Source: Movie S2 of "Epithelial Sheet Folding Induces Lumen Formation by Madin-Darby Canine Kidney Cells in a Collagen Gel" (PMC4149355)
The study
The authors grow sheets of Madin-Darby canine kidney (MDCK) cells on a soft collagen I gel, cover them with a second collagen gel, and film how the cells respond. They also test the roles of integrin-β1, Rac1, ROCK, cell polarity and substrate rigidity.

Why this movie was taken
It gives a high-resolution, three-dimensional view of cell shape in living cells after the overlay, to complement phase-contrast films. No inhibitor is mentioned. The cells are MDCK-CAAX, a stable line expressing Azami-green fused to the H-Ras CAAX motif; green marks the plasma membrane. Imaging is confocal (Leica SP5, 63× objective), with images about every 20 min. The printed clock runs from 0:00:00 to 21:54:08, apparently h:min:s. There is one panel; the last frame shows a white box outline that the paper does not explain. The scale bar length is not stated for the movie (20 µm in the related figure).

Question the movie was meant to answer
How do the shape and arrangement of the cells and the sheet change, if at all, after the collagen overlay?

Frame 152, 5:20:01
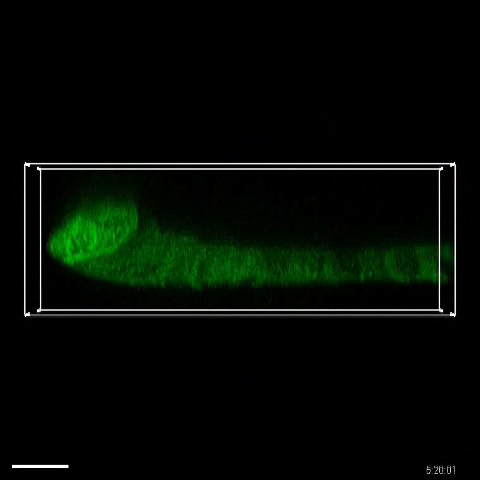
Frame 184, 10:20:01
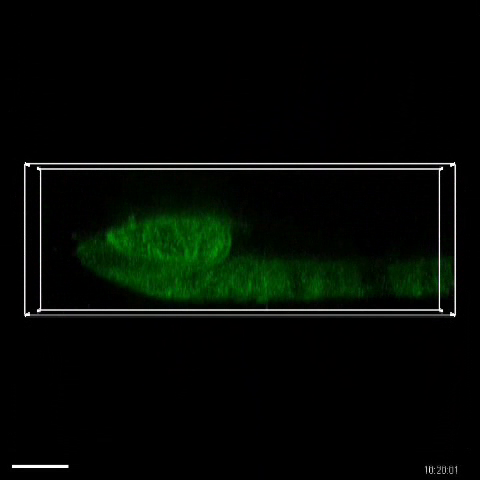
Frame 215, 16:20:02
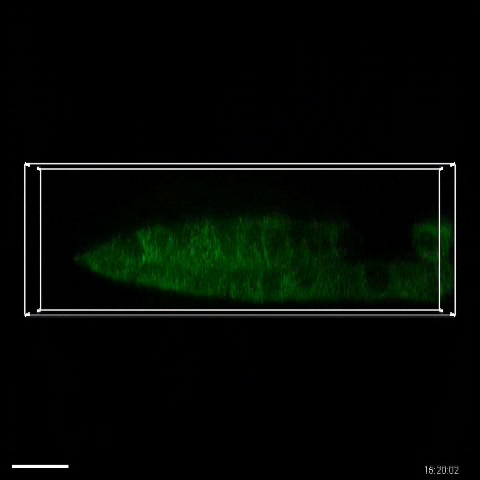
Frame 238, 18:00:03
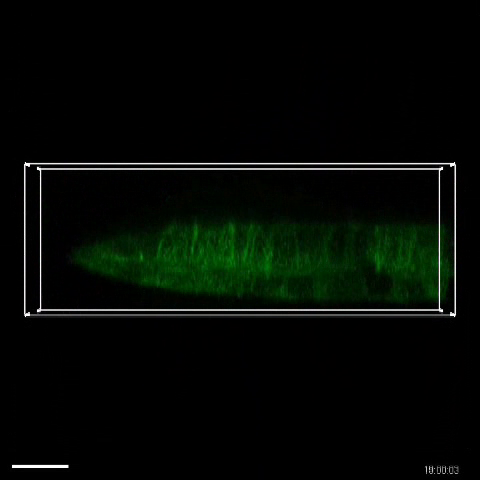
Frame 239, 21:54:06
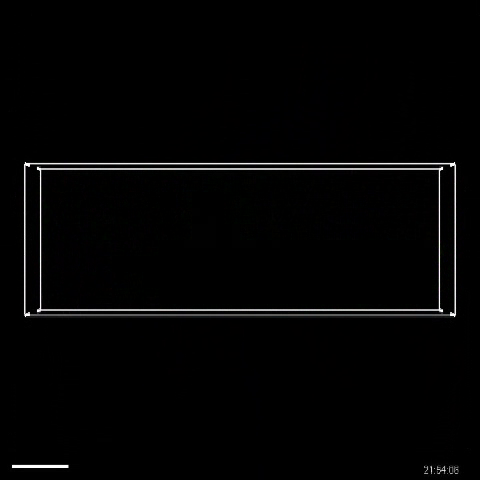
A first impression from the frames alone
Flap advances at a raised level over an unlabelled space, so interior cells may not be touching the overlay. Seen: the interior epithelium sits lower from about frame 130 to 184, while the flap's upper surface stays near its original height. The leading ledge (frames 191-205) then travels roughly one cell height above the interior cells, with dark space beneath. The opposing fold enters at a similar height, and the last gap fills from above downward. Established: this reporter marks only membrane, so collagen and fluid both look dark. Inference: the overlay may be tented off the interior, leaving a fluid-filled cleft bounded by apical membrane. The folds would then crawl on the cleft's roof, and interior cells might fail to start folds simply because they lack collagen contact. This challenges the earlier explanation that a free edge is required. The alternative is that gel fills the space and the flap displaces it.

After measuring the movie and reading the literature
Folding cell sheet crosses a collagen-free gap
In one filmed kidney-cell colony the middle of the sheet moves down about one cell height while its folded edge advances near the collagen lid's original level, and stained sections of other colonies in the same paper already show that the space ahead of such folds lacks collagen.

Limits first. The film shows one colony with a membrane marker; it has no collagen or fluid label and no fixed point in the gel. Whether the space holds gel, and how much of the sinking is focus drift, cannot be settled from it. The second half of the file repeats the first.

When a sheet of kidney cells on collagen is covered by a second gel, its rim folds up and crawls inward. The first reader saw the flap travel above the interior over an unlabelled space, and proposed that the overlay is held off the interior so that interior cells cannot feel it.

Most of the geometry is seen. In three usable columns of four, the interior's upper surface falls 31-39 pixels (about 11-14 um on the assumed bar) before the flap arrives, and its lower surface falls with it. In all four columns the flap's top then lies near the original upper surface, y 218-224 against 216-225; nearer the rim it does not keep one level. Columns move in step, as drift would give; the rim falls less than half as far, but it is also retracting. The long ledge is not borne out: the top of the front leads the bottom by at most about 3 um and sometimes trails it. The dark space is mainly ahead of the flap.

The paper's other colonies answer the gel question better. Collagen staining at six hours and in the untreated fifteen-hour section shows a collagen-free region ahead of the flap. A bead reflection section shows a dark band at flap height (my reading), and an F-actin section a raised flap front (my reading). The text reports the gel-free region, says that cells create it and migrate on the gel surface, and links it to matrix-degrading enzymes, because an inhibitor shrinks it. So the cleft is already published in the source.

What remains is the interior's descent, which I did not find mentioned. It suggests some mechanical separation, but cause is untested and drift remains possible.

The inference that interior cells do not fold because they lack contact is not supported. The overlay is poured as liquid. By 1:00 the rim has thickened while interior shifts are only -4 to +7 pixels, so no large gap precedes folding in view. Integrin-beta1 on the apical surface only at the rim is a sufficient alternative. Contact before folding was not imaged; the idea is untested rather than disproved. The two other movies opened cannot show depth.

Verdict: a real arrangement whose main point is in the source supplement.

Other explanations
R1: gel fills the space and is displaced or digested by the flap. Against: S10A/C show no collagen there, in other colonies. For: no gel label in this movie. About 12%.
R2: focus drift or gel settling gives most of the measured descent, and the flap's match to the old level is coincidence (flap about as thick as the drop). For: lockstep steps; no fiducial. Against: rim edge falls under half as far, but it is a moving point. About 40%; this would not alter the stained cleft, so it is not exclusive.
R3: overlay tented off the interior from the start. No pre-folding section with overlay contact could be judged (Fig 2C). About 10-15%.
R4: darkness from attenuation or bleaching. Against: flap and opposing fold are bright at the same height; mean signal falls only from about 30 to 23-26. Below 3%.

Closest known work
PMC4149355 (source; opened, passages and the figures listed): same assay, same collagen-free cleft, ascribed to MMP activity. What is left as new is small: a measured one-cell-height descent of one colony's interior, possibly partly drift. PMC4231087 (opened with find terms, no mention of overlay): MDCK polarity and matrix, not this assay. PMC2644975 and PMC3089628 (abstract openings only): integrins and lumen or tubule formation, no fold or cleft there. Older collagen-overlay work on tubulocysts is recalled from memory and was not found in these searches, so it is a lead only.

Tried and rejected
Debris as fiducials or fluid tracers: none usable; persistent hits are fixed pixels, frame-202 specks are transient. Gap versus gel background: uninformative. S1 round body above the interior: n = 1, rms step 0.38 px against 0.14 px for one debris particle outside; it stays in place until the fold arrives, so it neither shows free fluid nor rules it out. S7 (TGF-beta1): no depth view, no clear fold. A long ledge over dark space: not borne out by front tracking, although S6C shows a raised flap front in another colony.

